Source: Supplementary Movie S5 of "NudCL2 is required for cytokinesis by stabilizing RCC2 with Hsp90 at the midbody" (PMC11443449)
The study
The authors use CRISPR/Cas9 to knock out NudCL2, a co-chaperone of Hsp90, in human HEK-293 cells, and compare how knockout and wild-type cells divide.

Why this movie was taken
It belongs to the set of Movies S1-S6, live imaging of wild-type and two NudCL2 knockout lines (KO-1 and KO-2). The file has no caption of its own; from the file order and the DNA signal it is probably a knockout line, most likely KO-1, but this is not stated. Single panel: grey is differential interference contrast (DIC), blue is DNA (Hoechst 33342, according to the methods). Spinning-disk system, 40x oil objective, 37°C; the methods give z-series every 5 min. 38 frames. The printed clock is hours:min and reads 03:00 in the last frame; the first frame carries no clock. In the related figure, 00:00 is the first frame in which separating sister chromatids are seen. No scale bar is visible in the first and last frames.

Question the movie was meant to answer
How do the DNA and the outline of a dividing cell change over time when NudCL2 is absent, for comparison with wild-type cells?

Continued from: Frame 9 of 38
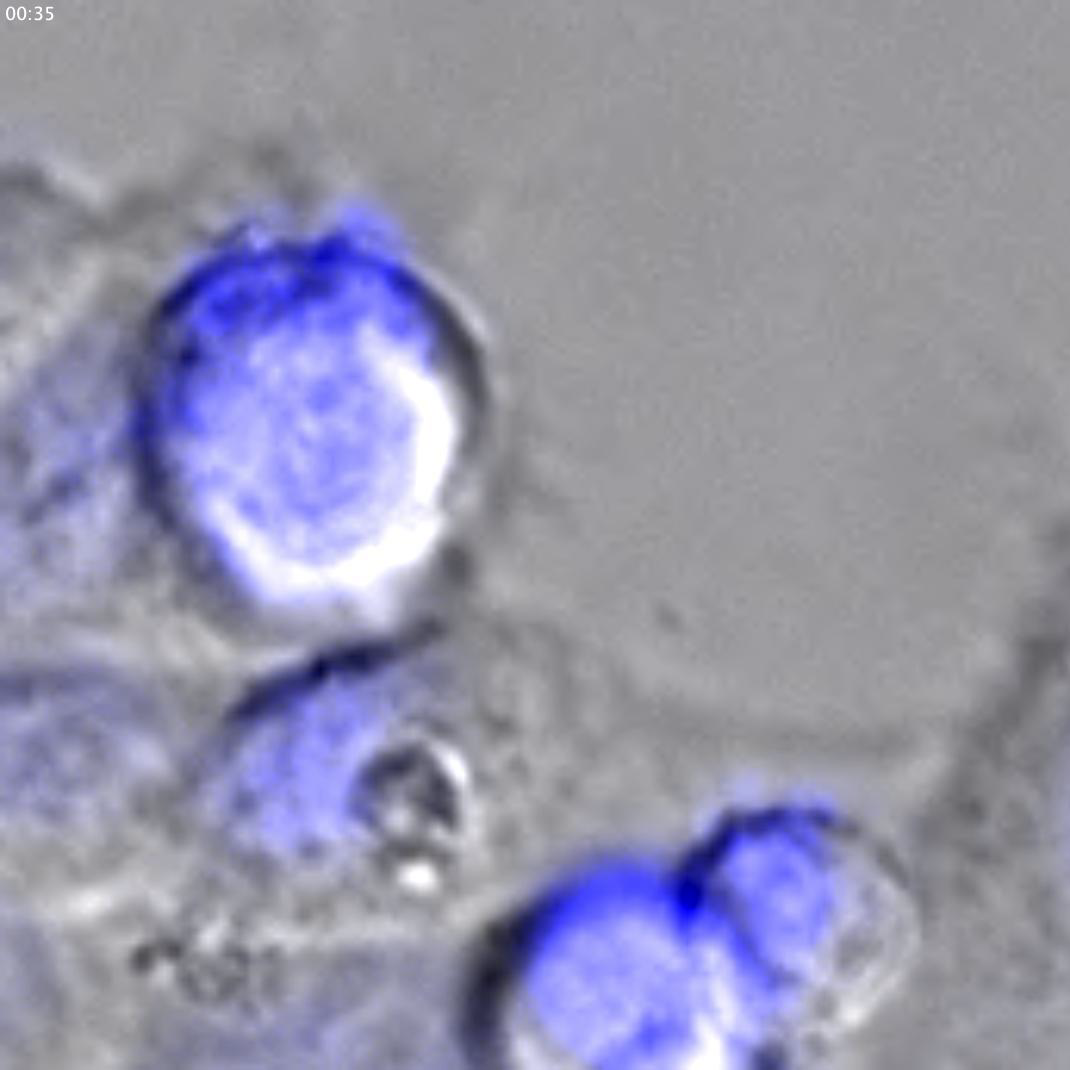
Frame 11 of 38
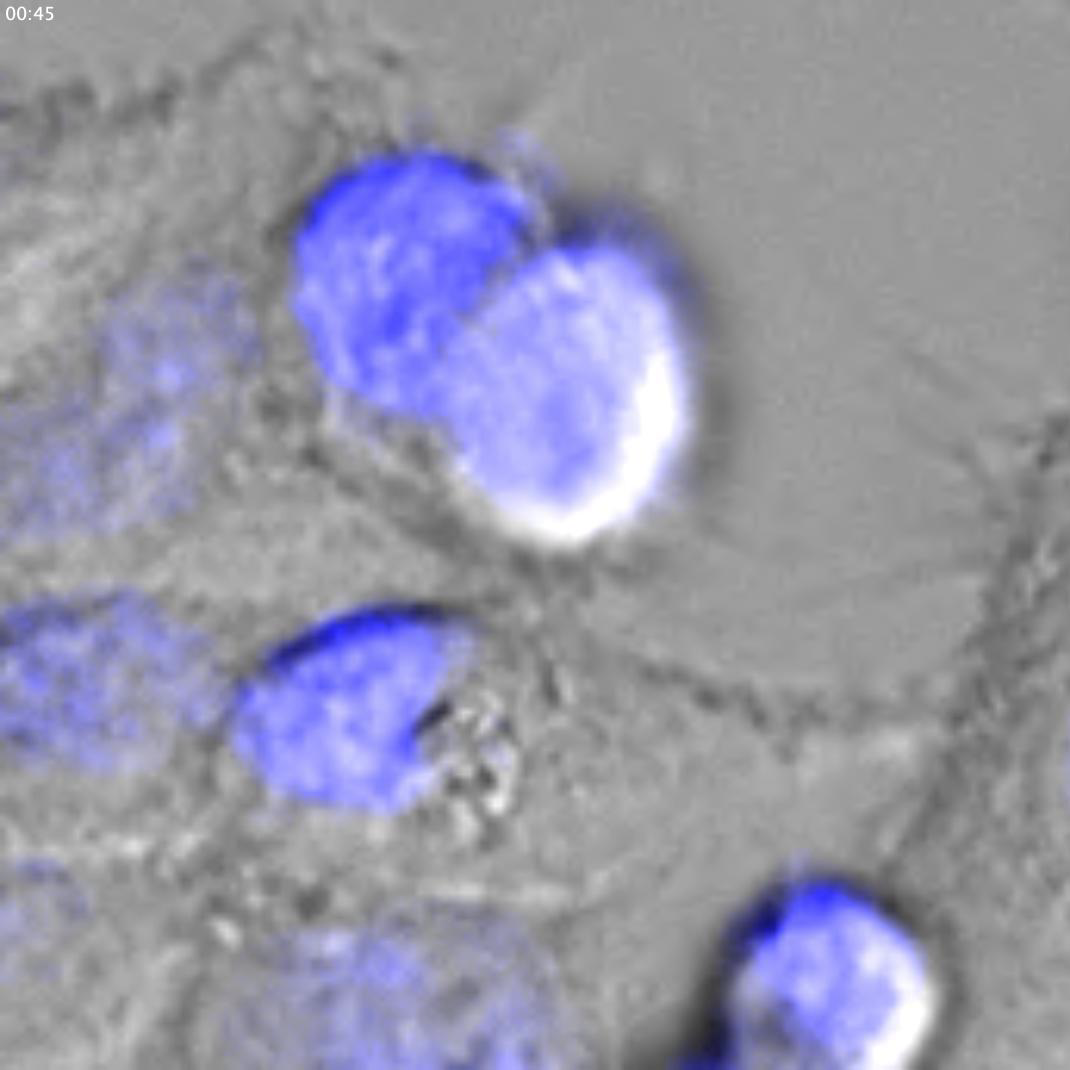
The daughters are emerging from their overlap as two bodies, so the nearly round profile at 00:35 came at least partly from one lying over the other. The pair has become two-lobed at 00:40, and by 00:45 a notch and a sharp line divide the lobes. The focal plane has also changed, since the neighbour's nucleus and granules and the thin processes over the bare substrate are now sharper, which helps reveal the division. The lobes show that the pair has not rounded into one body, but not that their cytoplasms are separate.

Hoechst signal fills much of both lobes, so each probably holds a re-forming nucleus, but the bright display hides nuclear edges and any trapped DNA. Two nuclei within one lobed cytoplasm remain possible, and abscission is still unresolved. The lobes stay pressed together with no thin intercellular bridge between them, unlike a companion recording in which daughters at the same time taper toward a narrow neck. One lobe keeps a thick, rounded edge, while its partner's outer edge is less refractile and may be starting to flatten onto the substrate.

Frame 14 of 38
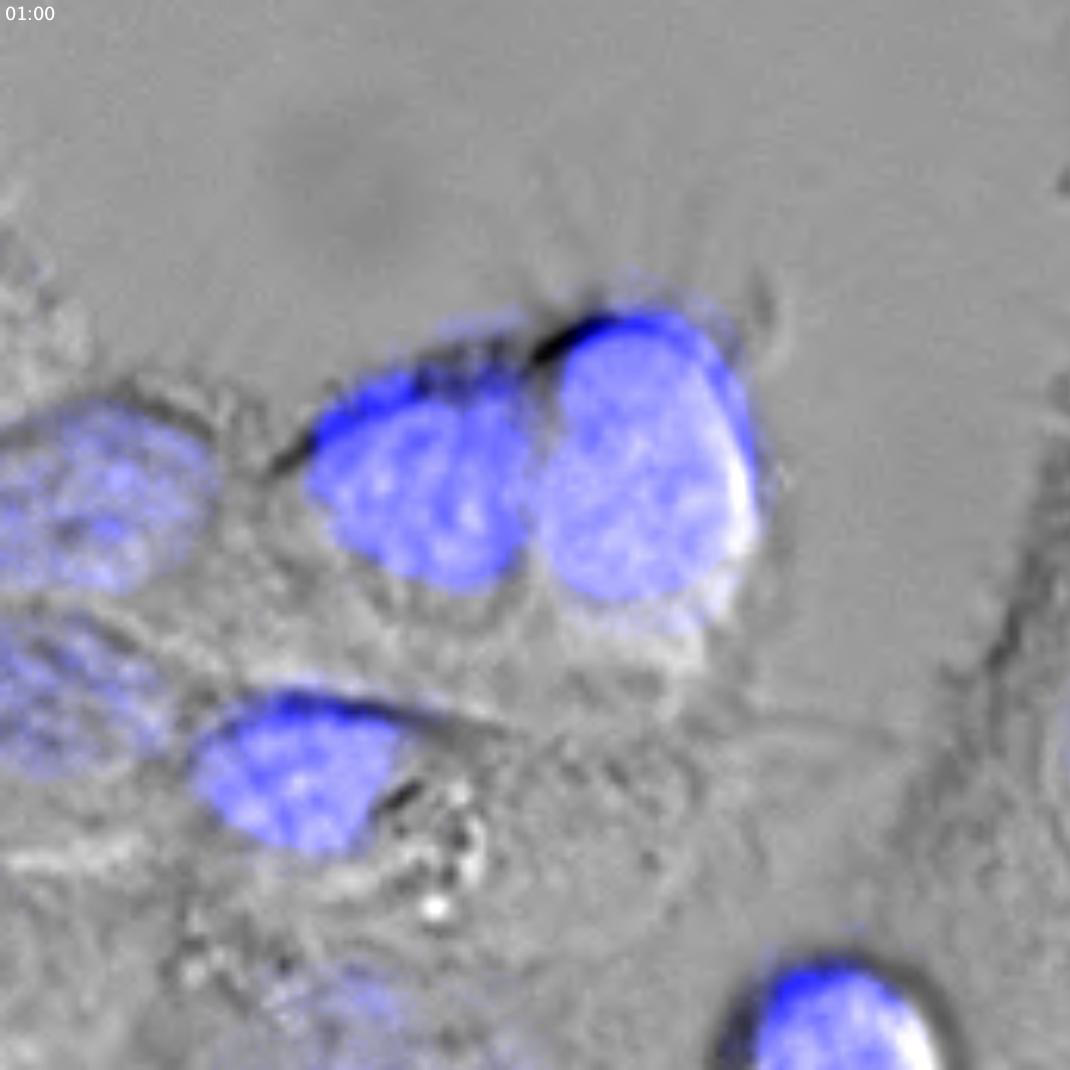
The pair is leaving mitotic rounding and spreading, with two full-sized interphase-like nuclei now side by side, and the two lobes are blending into one outline. The thick refractile rim has thinned, most clearly by 01:00, and flatter cytoplasm extends toward the neighbours, consistent with the cortex softening and substrate adhesions re-forming. The Hoechst masses have smooth outlines and mottled interiors, as expected of decondensed chromatin inside rebuilt envelopes. They look similar in size, which weakens the case for grossly unequal segregation.

The nuclei have moved from touching or overlapping to lying beside a narrow gap, with no DNA strand visible across it. Below them the cytoplasm shows no convincing cell boundary, although a notch remains at the free edge.

The line between the lobes at 00:45 may therefore have been the gap between two nuclei in one cytoplasm. Furrow regression into a binucleate cell is a serious possibility, because daughters in two companion recordings still have distinct outlines at this stage, one of them rounded and the other spread. Two closely apposed daughters would look similar, however, and neither the membrane nor the midbody is labelled.

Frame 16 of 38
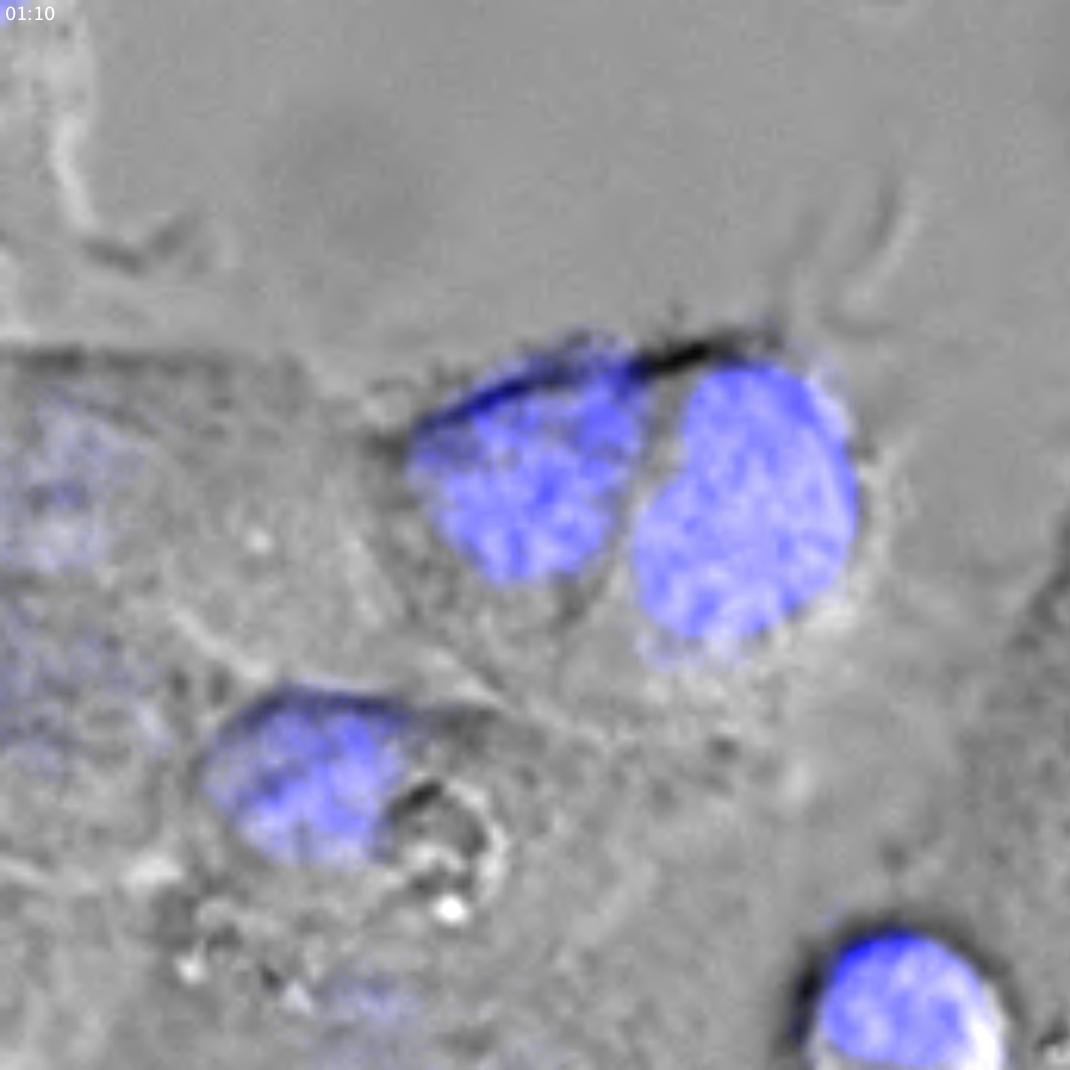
The pair is still flattening into interphase shape, and its two nuclei have settled into separate, stable positions. The last bright refractile rim, still present at 01:05, is gone by 01:10, consistent with the cortex relaxing as adhesions spread the cytoplasm. The pair has also shifted away from the cells on its attached side, while the vesicle-bearing neighbour barely moved, so part of this is probably real crawling or pulling as adhesions form.

A clear cytoplasmic gap now separates the nuclei, with no Hoechst strand across it, so a persistent thick chromatin bridge looks unlikely; a thin one could be missed. Dark patches in one nucleus may be nucleoli re-forming, and its sister is indented on the facing side.

The notch at the free edge has smoothed into one nearly continuous margin, which fits a binucleate cell. However, a faint dark line runs between the nuclei and continues into the cytoplasm below, and could be a membrane between closely joined daughters. Cytokinesis failure therefore remains unresolved.

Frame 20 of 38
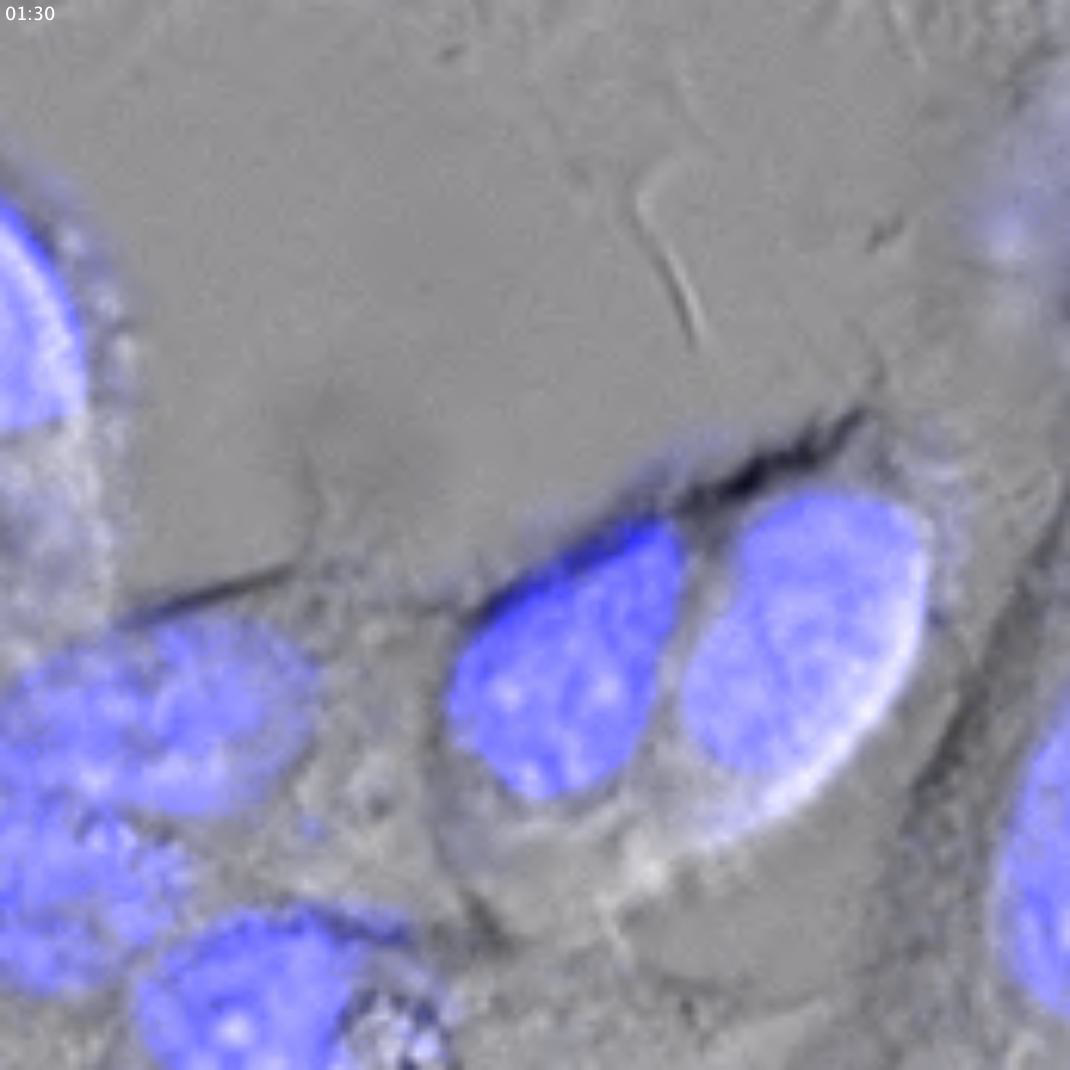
The two nuclei now behave as a settled pair, while the cytoplasm around them keeps spreading and feeling out the bare substrate. Over 20 minutes they keep the same narrow gap and neither divides nor drifts off, as expected of nuclei sharing one cytoplasm or of tightly adhering sisters. From 01:15 to 01:25 the free edge beside them draws out into a tapered protrusion ending in thin fibres, probably actin-driven, and by 01:30 it looks shorter and thicker.

That margin spans both nuclei as one edge, and the dark line that ran below the gap is no longer convincing, so a binucleate cell after furrow regression gains some weight. The gap itself could still hide a membrane, so this is not proof.

No DNA strand or clear micronucleus is visible. A bright rim reappears along one nucleus from 01:15, so I was premature in calling cortical flattening complete at 01:10, although the focus shift at 01:30 may strengthen it there.

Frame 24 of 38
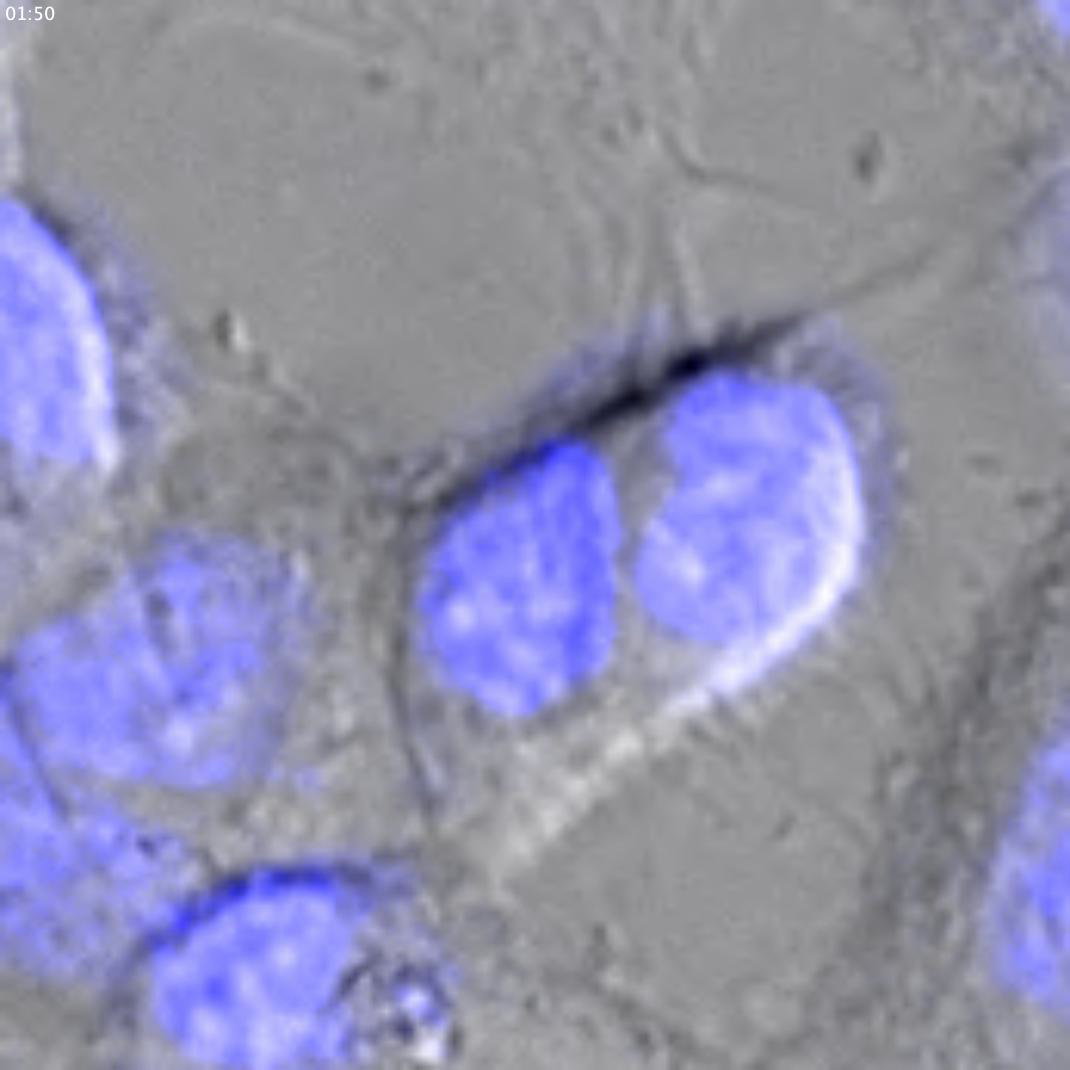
The two nuclei are now travelling together as the surrounding cytoplasm moves over the bare substrate. They advance toward the free edge, most quickly between 01:40 and 01:45, while the vesicle-bearing neighbour shifts far less, so this is probably real migration. Thin fibres multiply at that edge, from one or two at 01:35 to a converging fan by 01:50, and another runs toward a distant cell. They are probably actin-rich protrusions or retraction fibres anchoring the edge; DIC cannot tell which.

The opposite margin has straightened into one taut edge passing below both nuclei, as if under tension. With the free edge also continuous, shared movement strengthens the case for one binucleate cell, although tightly joined daughters could move together and no membrane is labelled.

One nucleus has a deeper dent facing its partner by 01:50, perhaps from a centrosome or Golgi there. No DNA bridge is visible. The bright rim has persisted, so it was not just the 01:30 focus shift: the pair still has a steep side and is incompletely flattened.

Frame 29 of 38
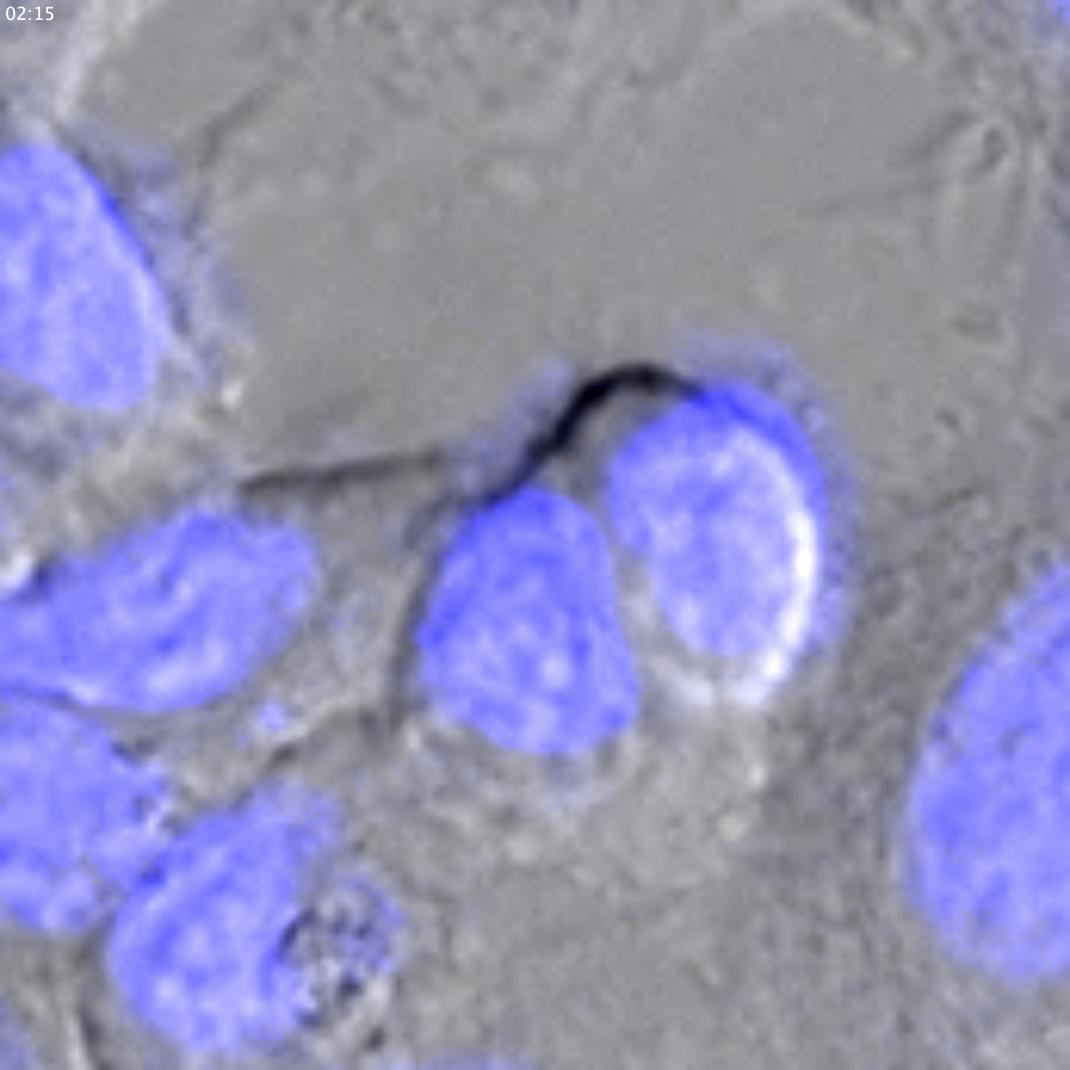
The pair has lost its anchorage on the free side while cytoplasm has closed the bare patch on the other. From 01:55 to 02:10 the taut opposite margin gives way to granular cytoplasm filling the space, from the pair, the approaching large-nucleus neighbour or both. Meanwhile the free edge's fan of fibres dwindles; by 02:10 one long process remains, and by 02:15 it is gone and the edge has curled into a thick arc. Adhesion release followed by actomyosin recoil probably explains this fast step, though focus may have shifted too.

The dented nucleus becomes a smooth oval in the same five minutes, as if a deforming load was relieved, or because it rotated or the focal plane changed.

A dark line lies in the gap at 02:00–02:05, at first midway between the nuclei and then along one nuclear edge, and is no longer there by 02:10–02:15. It could be a membrane passing through focus or just the edges of the envelopes, so it is weak evidence for separate cells. A bright rim now curls around the lower end of the oval nucleus; this may be a cell boundary or simply the steep side of a raised nucleus in shared cytoplasm. The choice between one binucleate cell and two joined daughters stays open. No DNA bridge is visible.

